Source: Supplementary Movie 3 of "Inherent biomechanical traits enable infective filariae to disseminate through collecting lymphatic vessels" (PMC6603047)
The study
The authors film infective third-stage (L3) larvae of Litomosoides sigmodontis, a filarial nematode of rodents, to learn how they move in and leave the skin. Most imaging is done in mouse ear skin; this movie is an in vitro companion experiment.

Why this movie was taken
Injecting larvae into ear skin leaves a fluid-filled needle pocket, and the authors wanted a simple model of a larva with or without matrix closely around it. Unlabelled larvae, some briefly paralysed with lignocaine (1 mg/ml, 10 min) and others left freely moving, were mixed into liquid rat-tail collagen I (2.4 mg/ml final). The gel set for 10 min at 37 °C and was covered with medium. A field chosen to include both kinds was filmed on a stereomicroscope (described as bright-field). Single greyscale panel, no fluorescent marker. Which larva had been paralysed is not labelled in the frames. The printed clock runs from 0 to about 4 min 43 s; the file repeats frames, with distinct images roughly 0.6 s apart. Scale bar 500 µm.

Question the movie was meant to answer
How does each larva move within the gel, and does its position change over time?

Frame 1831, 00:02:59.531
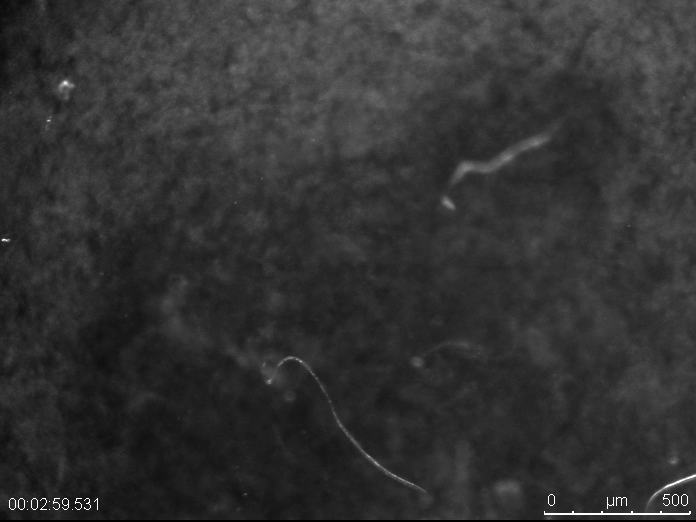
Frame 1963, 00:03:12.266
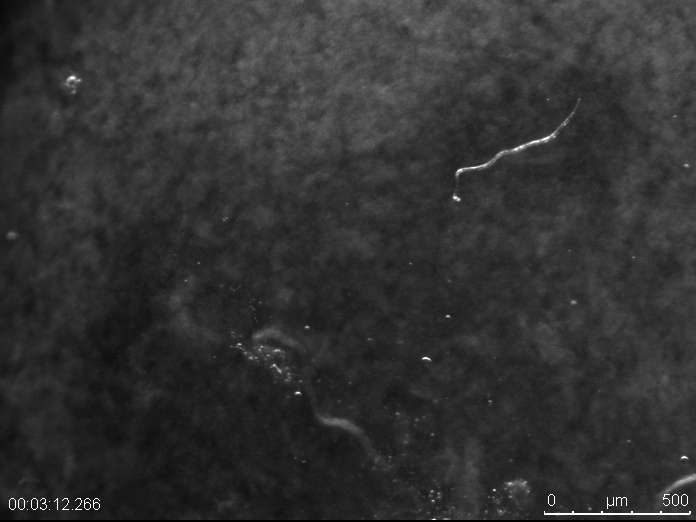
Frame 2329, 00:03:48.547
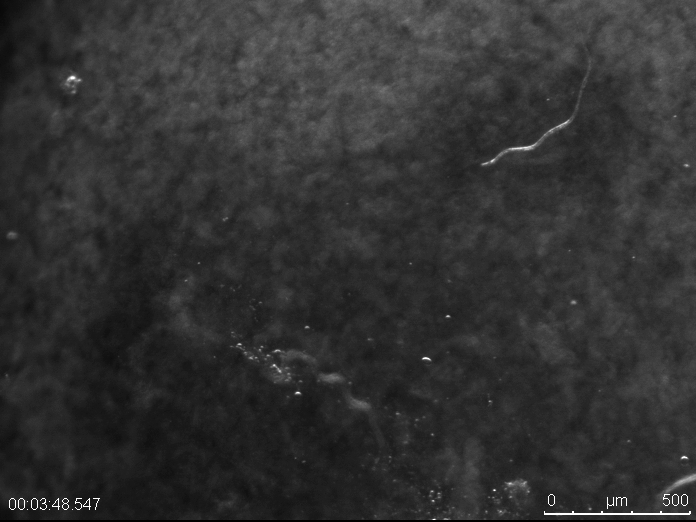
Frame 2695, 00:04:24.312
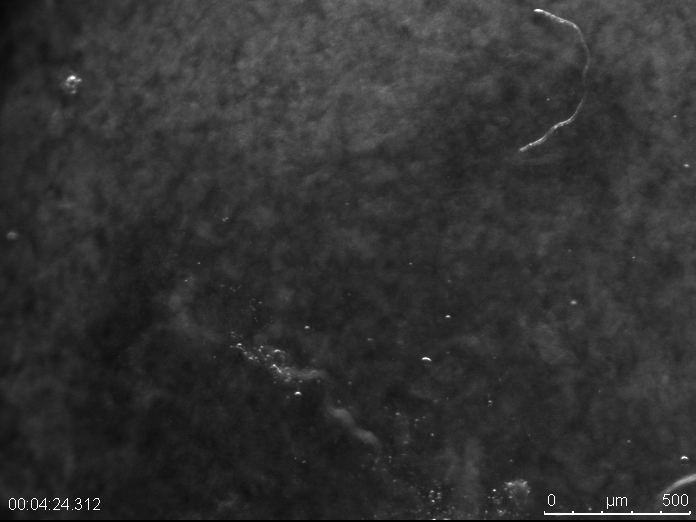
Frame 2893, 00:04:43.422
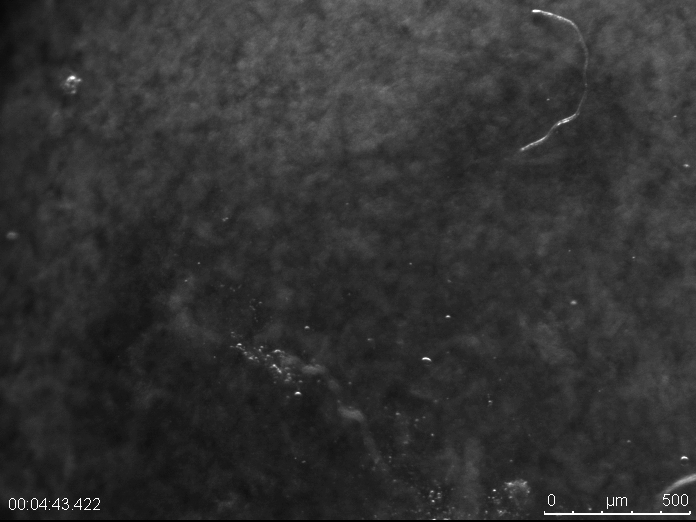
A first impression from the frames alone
The wave rhythm continues unchanged when forward progress stops. Shallow bends run from the leading end to the rear about every 4-5 s while the body gains only 2-3 µm/s. After about 4:24 they continue at about the same interval (about every 4 s) while both ends stay within about 10 µm for 19 s. The motor pattern and the displacement are therefore uncoupled within one animal in one gel, so a loose pocket is not needed for waves to fail. Known nematode mechanics make thrust depend on surrounding resistance. My inference is that the limit here lies at the leading end (matrix resistance, or no cutting or softening of collagen) or in a small fall in bend amplitude. Cooling of the gel is a less natural explanation, because it should slow the rhythm too.

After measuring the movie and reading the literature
Worm keeps making body waves while stalled
In one parasitic worm larva filmed in a collagen gel, bends kept travelling down the body about every four seconds during one stop of about 25 seconds, although bending weakened towards the rear; why it stopped is unknown.

What could not be tested comes first. This is one larva and one stop, cut off by the end of the movie. Gel fibres, force, temperature and enzyme action were not imaged or varied, so the cause is untested. None of the four other movies opened could serve as a repeat, and neither of two earlier slow phases gave a readable rhythm.

What is seen. The upper larva was traced tip to tip in 103 distinct images. Its forward gain falls from about 2.4 to 0.1 µm/s near 4:20. Bends keep travelling from the leading end to the rear. Mid-body dominant period is 3.98 s before and 3.86 s after, mid-body bend size does not fall, and wave speed there stays at 63-79 µm/s. Repeated frames and drift were checked.

What goes against 'unchanged'. Rear bending falls about 40%, beginning before the stop. Rear zero-crossings become somewhat more frequent and neck ones less frequent. Two rear bins switch to 0.51 Hz during the stop, and the front stretch beats near 0.52 Hz in both phases, which projection could produce. The rhythm persists, but not every part of the pattern is the same.

What it may mean. Waves and displacement were almost uncoupled before the stop: the larva gained only 2-6% of its wave speed. So this is the loss of a small net gain, in an animal that had moved by stops and bursts earlier. Resistance near the tip is my leading reading, at about 40%: the tip swings in place beside a dark spot that was there before it arrived, and the projected body is about 2.5% shorter. Contact with the spot is not shown. The stopping order of the two ends does not settle it, and I have withdrawn the claim that the lead stops first. Weaker rear drive, a widened track and a behavioural pause all remain open. For that reason the reader's inference that a loose pocket is not needed is not established.

What was known. The movie legend reports only that this larva could migrate. The paper describes and plots negligible progress between bursts in skin, and its review file says larvae spent most of their time on 'movement without net advancement'. A 2005 study filmed the same species undulating in gel-like tissue, with some heads not advancing and one trapped but oscillating. What is left as new is a wave-resolved measurement across a single stop in plain collagen: a modest new case of a known kind.

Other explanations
1. Weaker posterior drive (about 20%). For: rear rms 6.2 to 3.6 µm, beginning before the stop. Against: mid rms steady or slightly up.
2. Widened track, too little grip (about 15%). For: low gain per wave throughout. Against: no consistent rise in lateral excursion. Untested, gel not imaged.
3. Behavioural pause or probing, as in the paper's lags (about 15%). For: tip keeps swinging in place; stop-and-go history. Cannot be told from resistance here.
4. Movement in depth hidden by projection (about 7%). For: 2.5% shortening. Against: both ends stop in the plane, front stays sharp.
5. Cooling, lignocaine or light (about 2%). For: none measured. Against: dominant period unchanged. Not directly tested.
6. Repeated frames, drift or tracing artefact (about 1%): checked in checks.

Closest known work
Nearest: PMC6603047 (source, passages read): movement without net advance in skin, same species. PMC1177976 (Filaria J 2005, findings read in full): same species in gel-like tissue; head-to-tail waves; head moved forward in 73% of primary and 8% of vaccinated cases; Additional file 4 describes a slightly oscillating head trapped in a dense gel-like structure. What is left as new: period, amplitude and wave speed measured across one stop, in one larva, in plain collagen.
PMC5780042 (eLife 2018, passages read): C. elegans head and tail can beat at different frequencies, and frequency depends on load; bears only on the double-rate front. There the tail, not the head, was usually faster.
PMC12350745 (Nat Commun 2025, passages read): Strongyloides larvae halt and push with the head at the skin surface; body waves not reported in what I read.
PMC3531286, PMC6811592: search results only, not opened.

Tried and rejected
Two earlier tracers failed (a check lost the dim mid-body, a check lost the rear tip) and were replaced. Earlier slow phases as repeats: 0 of 2 usable; lateral rms 1.4-2.3 µm with inconsistent spectral peaks (0.16 and 0.33 Hz). Lead-stops-first order: not supported by the windowed speeds, withdrawn. Movie 12: open channels, no matrix. Movie 15: one blurred soil nematode whose bright mass shifts by tens of pixels while changing shape. Eight literature searches (the first including filarial L3) gave no direct match; they cover only openly available titles and abstracts. No further analysis could be run at this check because the call limit was reached.

